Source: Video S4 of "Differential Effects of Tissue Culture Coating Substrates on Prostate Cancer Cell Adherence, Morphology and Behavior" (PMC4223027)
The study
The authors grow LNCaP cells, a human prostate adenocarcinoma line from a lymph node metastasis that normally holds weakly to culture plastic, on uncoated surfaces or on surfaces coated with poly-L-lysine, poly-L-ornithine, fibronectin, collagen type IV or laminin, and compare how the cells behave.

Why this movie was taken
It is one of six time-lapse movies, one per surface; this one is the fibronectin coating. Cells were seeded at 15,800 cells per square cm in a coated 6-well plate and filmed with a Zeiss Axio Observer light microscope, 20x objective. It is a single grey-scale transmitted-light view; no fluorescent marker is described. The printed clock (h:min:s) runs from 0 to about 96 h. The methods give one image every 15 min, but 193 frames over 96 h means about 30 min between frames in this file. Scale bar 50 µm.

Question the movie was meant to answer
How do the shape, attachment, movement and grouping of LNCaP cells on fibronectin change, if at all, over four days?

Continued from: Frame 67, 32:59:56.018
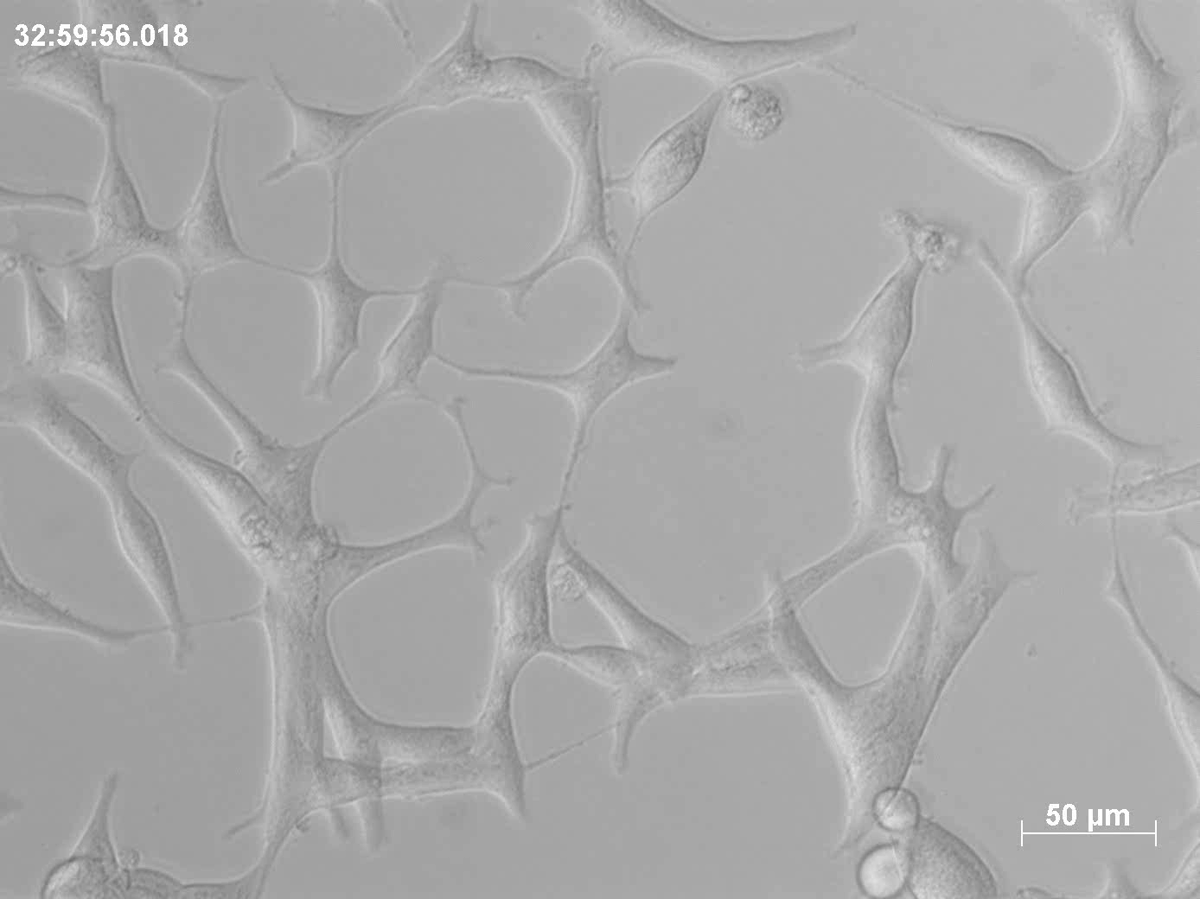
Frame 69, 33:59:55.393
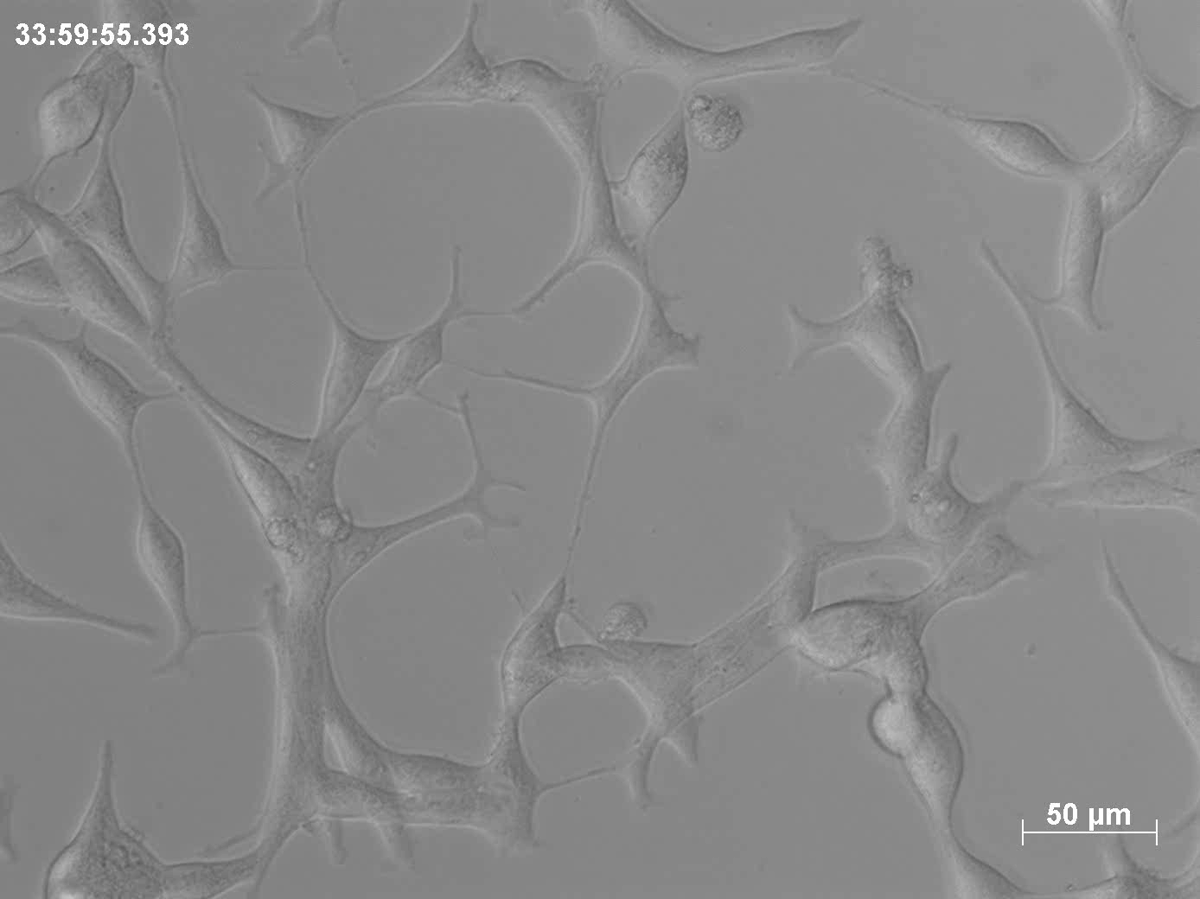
The base of the right hub has lost its lower grip and retracted, showing how quickly stored tension can collapse a spread cell. By 33.5 h its broad lower margin has pulled up into a thick body, and the main opening then shrinks to a slit. Probably matrix adhesions failed and myosin contracted the freed end. The attached bright sphere travels roughly 60 µm upward in the hour, and the domed neighbour is drawn into a teardrop with a downward tail, consistent with load passing through cell contacts.

The suspected division remains unproven: one sphere stays distinct, while the smaller one now looks continuous with the neck joining hub and domed cell, so it could be a flattening daughter or a bleb.

Other cells rewire the network. The hub's star-shaped cell extends an arm to the right-hand spindles, and the central-left star cell loses its left link as its body descends onto the left hub. The rounded lower-left cell spreads after 33.5 h, again showing reversible adhesion.

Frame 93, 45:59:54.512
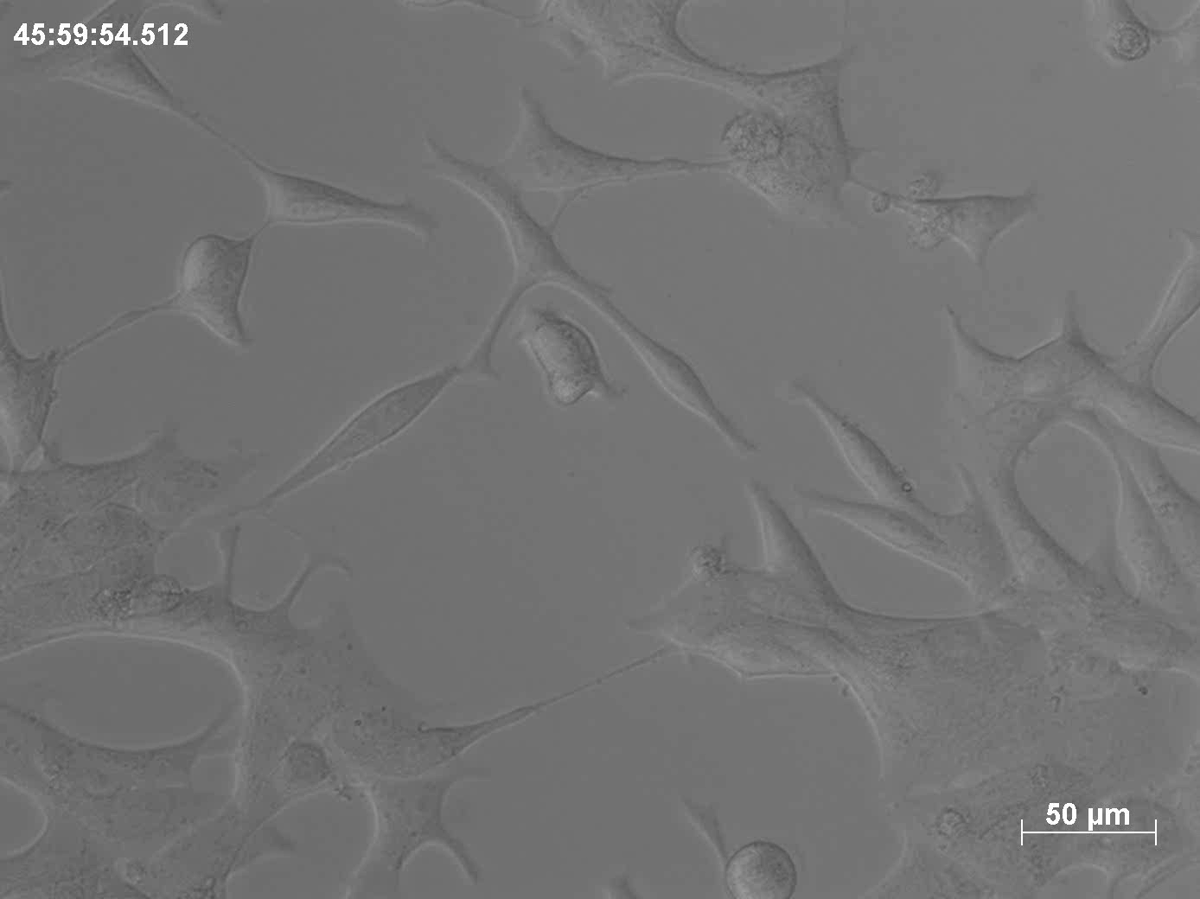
Matrix grip returns to the collapsed right hub, and two hubs grow into broad, thin sheets. By 36 h its base has re-spread into a tapered body, then its cells flatten and merge visually with neighbours through 40–46 h, until boundaries are hard to trace. Renewed integrin-driven protrusion, incoming cells and division all probably contribute. The earlier view of hubs as merely temporary needs softening: cords can consolidate again.

The lower-middle group shifts right and joins this sheet. One cell left in the gap between the sheets loses its links and rounds up by 41.5 h, then crawls alone about 150 µm in 4.5 h, a ruffled front ahead of a thin tail, to reach the central cells. The bare matrix is crossed by a single thread from the left sheet, which parts at 42.5 h, spans again by 43 h and holds to 46 h. The central cells remain slender, so sheet and spindle states coexist.

Division is now well supported around the right hub. Single smooth spheres become pairs at 34.5–35 h on its right arm and at 37–37.5 h on its upper column. Above the right sheet a flat cell carrying a small particle rounds into a sphere by 43 h, is two rounded bodies at 44 h and two spindles by 46 h. The earlier distinct sphere is gone by 36 h, leaving that division unresolved. A new smooth sphere near the lower edge may be entering mitosis.

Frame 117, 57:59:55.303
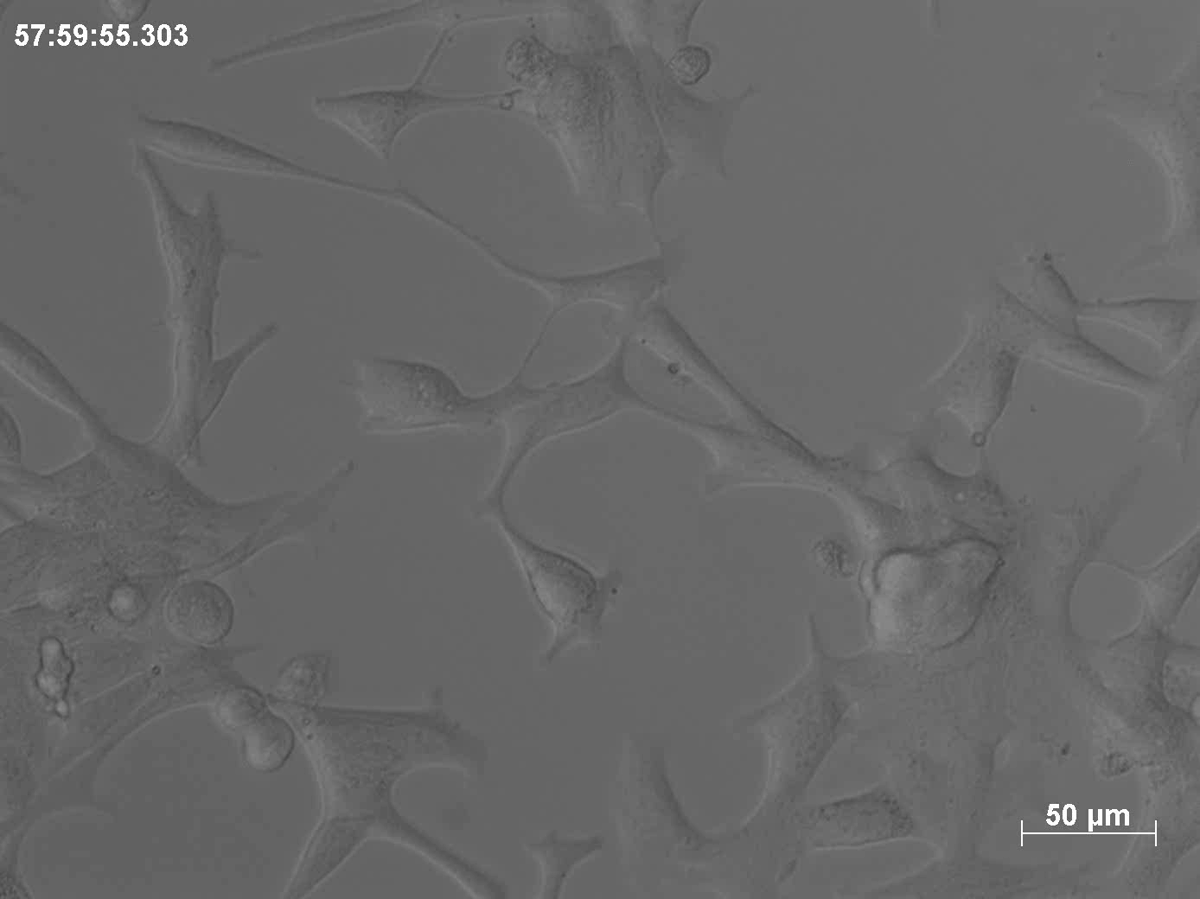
Parts of the fibronectin-bound layer now lift into mounds, so cells locally lose matrix grip while staying attached to one another. On the right sheet's upper margin a sphere divides at 48–48.5 h; rounded lobes pile up at this margin by 51.5 h and become one smooth dome about 50 µm across by 58 h, while cells around it stay flat. Cadherin contacts and cortical tension may have overcome matrix grip there, though cells may simply have climbed onto neighbours or been slow to flatten after division. The upper group also bunches into a lobed mass from 51 h but has re-spread by 57–58 h, so mounding can reverse.

Strands are lasting longer: the central cells reach the right sheet by 48 h and remain linked to it while the cells along the strand rearrange. The left sheet's thread is gone by 48 h.

Proliferation continues: beside the right sheet, single spheres become pairs at 52–52.5 h and 54.5–55 h, and the later pair is flat again by 55.5 h. In the upper right, by contrast, two joined spheres at 56 h are not new daughters. They are two cells already separate at 53 h that lined up like one spindle and then rounded, another reversal of spreading. A knobbly, refractile body on the left sheet from 54 h is probably a dying cell.

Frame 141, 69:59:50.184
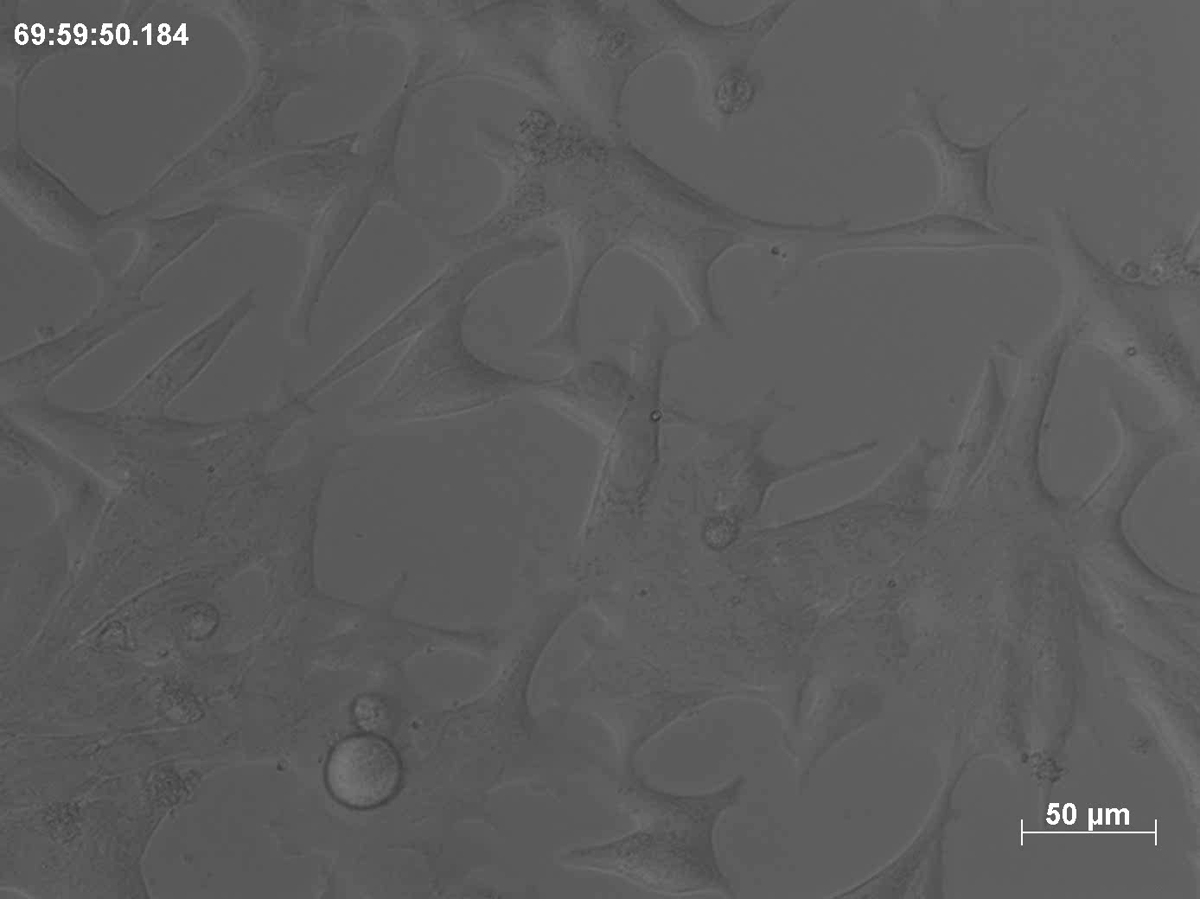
The mound proves temporary: matrix grip regains the upper hand, and the two sheets grow into a nearly continuous layer. The 50 µm dome flattens by 60 h; a smaller lobed mass rises in the same area at 60.5 h and has spread by about 63 h. Its largest lobe is a rounded body at 61 h and two bodies at 61.5 h, so mitotic rounding may have lifted part of it. The earlier idea that cohesion had overcome matrix grip therefore holds only for brief, local episodes.

The left and right sheets push thin margins toward each other, link below the centre by about 66 h, and by 70 h enclose a window of bare fibronectin. Migration and spreading probably do most of this, with proliferation adding cells. The concave free edges suggest tension carried between anchored corners. Above, the upper group's rightward process reaches the right column by 66 h and persists.

A central cell rounds at 61.5 h, becomes two joined spheres at 63 h and re-flattens as two cells by 64 h, a probable division; spheres in the right sheet give pairs at 63.5 and 69 h. Another cell behaves differently: a flat cell of the left sheet rounds into a smooth 28 µm sphere by 67.5 h and is still a single sphere at 70 h, longer than the hour or so of the dividing cells. It could be delayed in mitosis or swelling before death. The knobbly body is gone by 66 h, probably shed.

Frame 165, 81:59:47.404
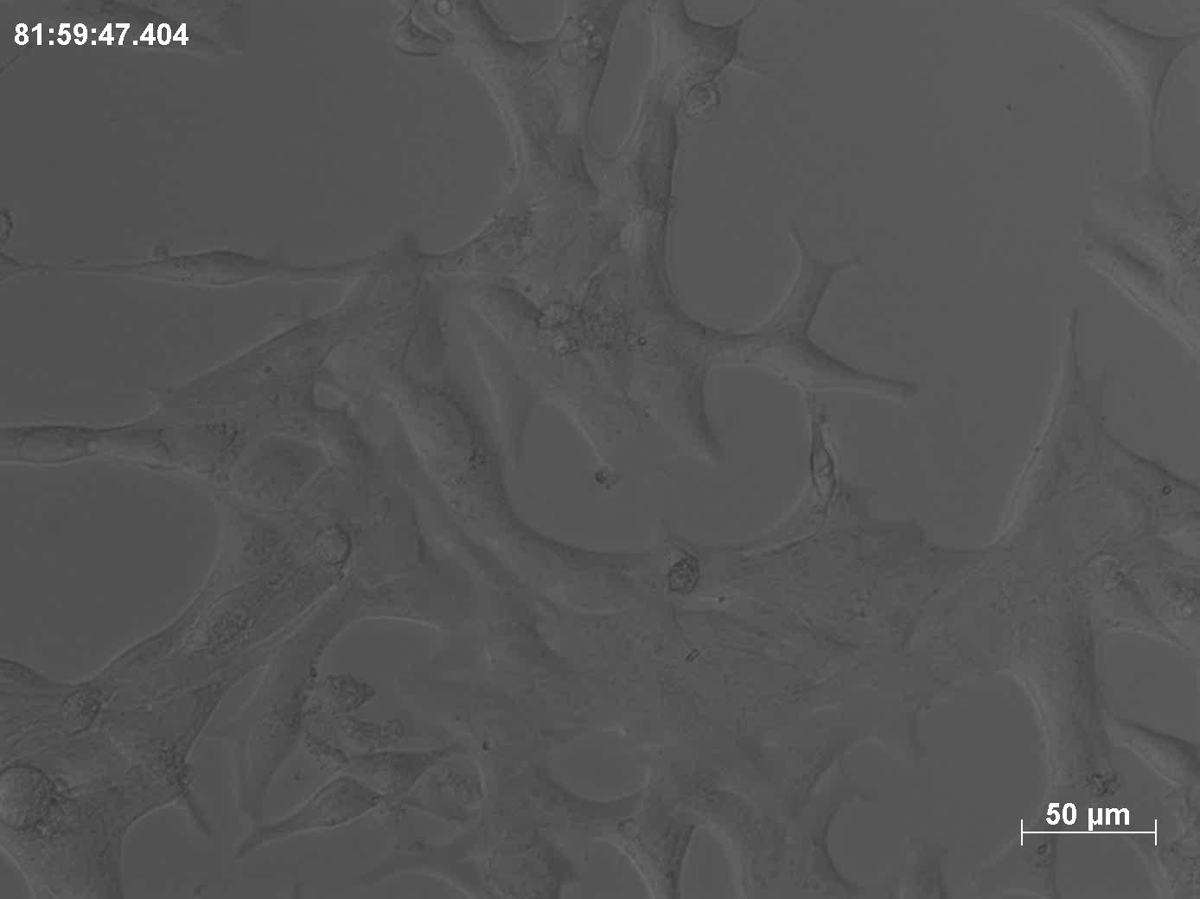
The cells are consolidating into one branched layer by drawing together, while vacating fibronectin elsewhere. The upper group migrates toward the central sheets, carrying its granular debris about 70 µm, and its descending processes widen into a continuous mass by 82 h. The window between the sheets narrows, is crossed by cords and has largely closed by 76 h, although other gaps open nearby, so coverage is still dynamic. Meanwhile the upper-left spindles mostly leave, and by 82 h a thin strand spans the bare area there. Probably integrin-driven crawling and myosin tension along cell contacts act together. The upper group's bridge to the right column, noted earlier as persistent, has failed by 72 h, leaving free arms.

The 28 µm sphere stays smooth until 75 h, then breaks into a cluster of round blebs within 30 min and leaves granular remnants. It was round for at least 7.5 h, against an hour or so for the cells that divided, and gave no spreading daughters, so normal mitosis is unlikely; it probably died. Long mitotic arrest is known to end in caspase-driven death in other cells (PMC5278668), but nothing here shows its chromosomes. Nearby, a sphere at the left sheet's edge becomes two bodies at 77.5 h, probably a completed division.

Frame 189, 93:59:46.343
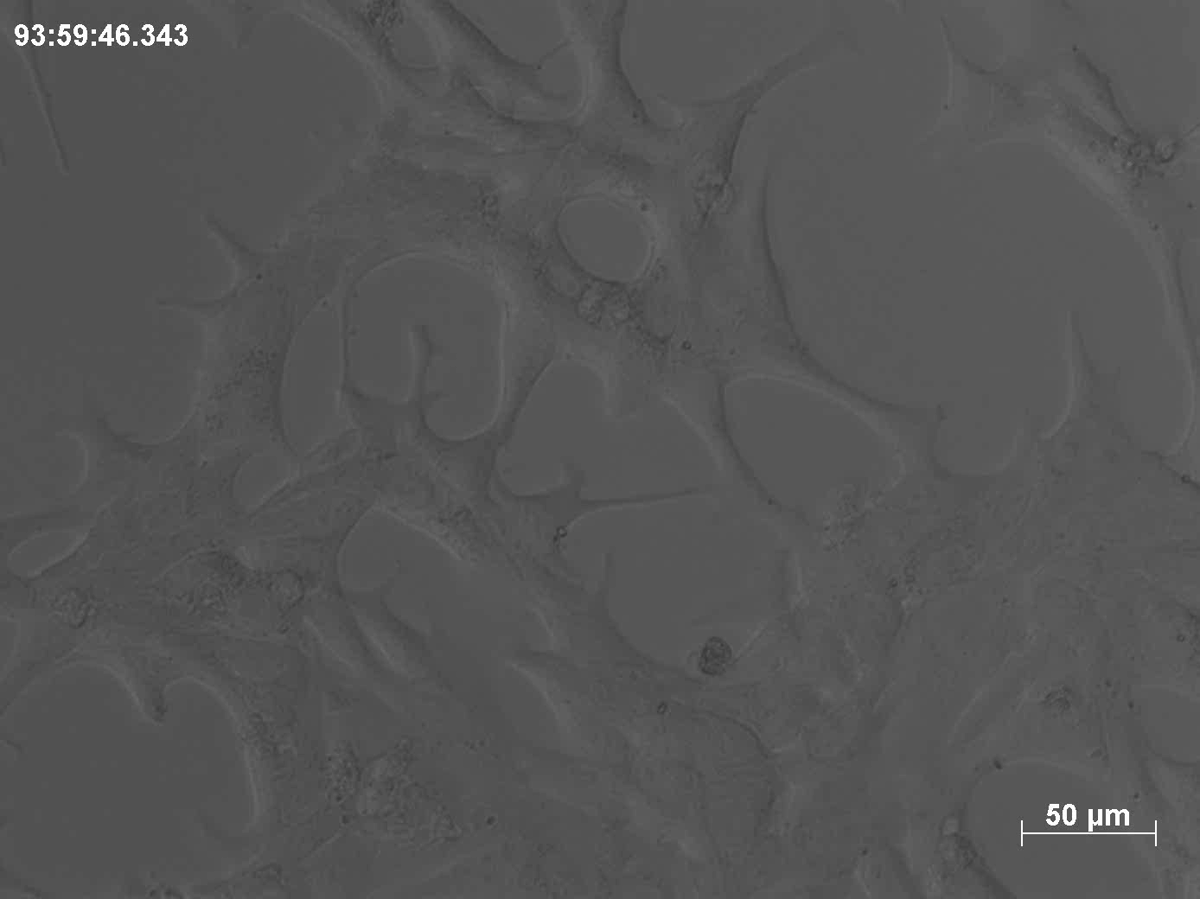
Cells are redistributing rather than settling into a closed monolayer, so the central consolidation described at 82 h was only partial and short-lived. By 84 h they have spread over much of the central bay while vacating the fibronectin just left of it. That opening grows from roughly 50 to 80 µm across by 86 h. Migration and tension along cell contacts probably drive this; the cords and smooth concave edges fit contractile actomyosin spanning adhesive anchor points, though neither is labelled.

The largest opening has a different cause. Below, two smaller openings are separated by a cell stretched between them. Between 87.5 and 88 h that cell lets go, leaving a thin fibre at the far side, and pulls into a teardrop; at 88.5 h it is a sphere and the two openings have merged. At 89 h two rounded bodies lie there, and by 89.5 h both are spreading. So mitotic rounding, which loosens matrix grip, probably removed the partition. The merged opening reaches about 125 µm by 90 h before thin margins partly refill it.

Protrusion still opposes opening: a narrow process enters the upper-left window by 92 h and lengthens, and the upper group's right arm, free at 88 h, has joined the right sheet by 92 h. The upper-left strand retracts early, whereas cells close the left bay by about 90 h. Other spheres, at 86 and 91 h, re-flatten within an hour with no daughters I can identify.

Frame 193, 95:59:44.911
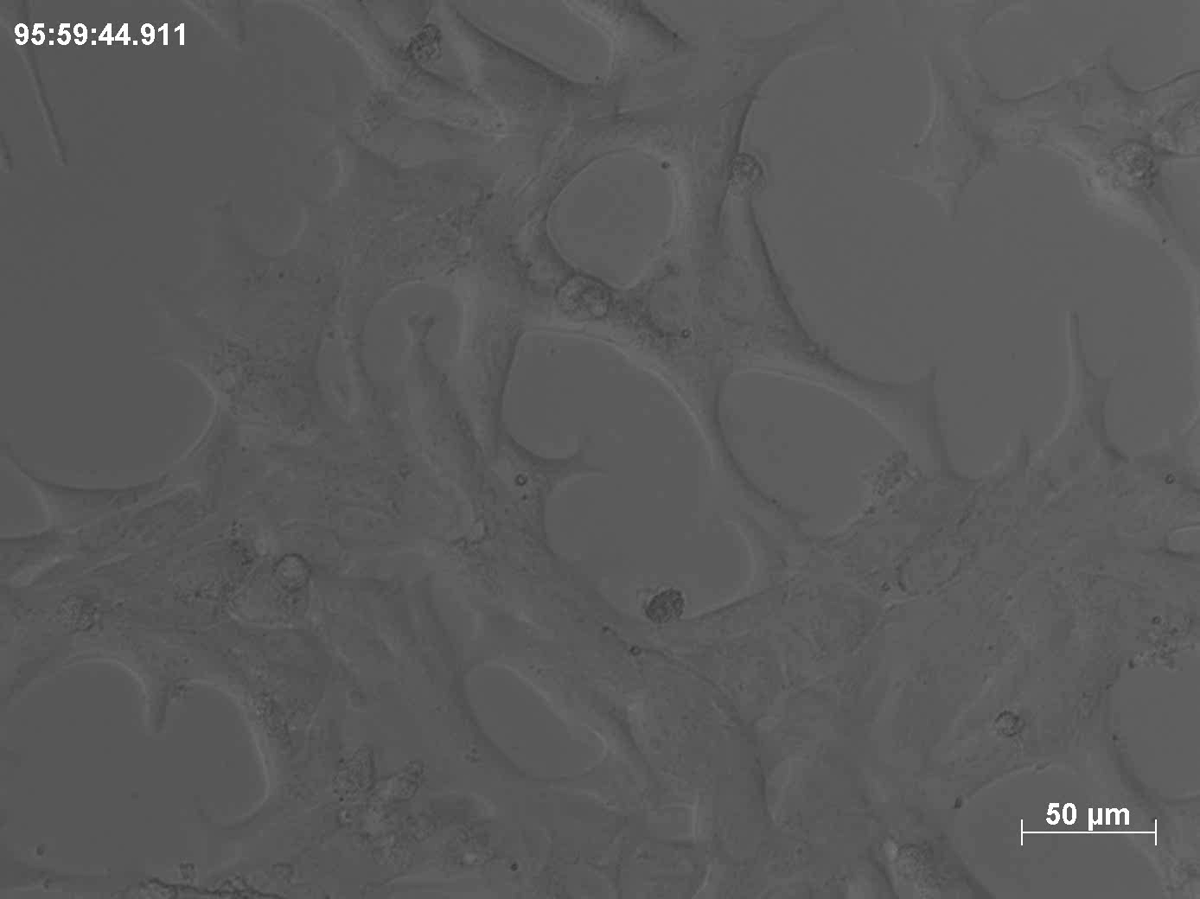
At four days the cells still grip, spread and release, so the fibronectin-bound layer has become a branched, open sheet rather than a stable monolayer. Beside the centre, a thin cell margin spreads across part of the central window and by 95.5 h partitions it above the crossing cord. Within the next 30 min both margin and cord give way, leaving one large opening and a stub on its left edge. Probably the far-side adhesion failed and myosin-driven retraction followed; this is much faster than the protrusion that built the partition.

Elsewhere protrusion wins. The process inside the upper-left window meets advancing margins, and that window narrows from about 60 to 37 µm while the slit beside it almost closes. The upper oval opening instead widens to about 50 µm. Cells also fill the upper part of the lower-left gap, leaving a smaller oval.

I see no clear division. Over the movie, fibronectin supported near-universal spreading and motility, with reversible grouping throughout; one surface alone cannot show how specific that is to fibronectin.

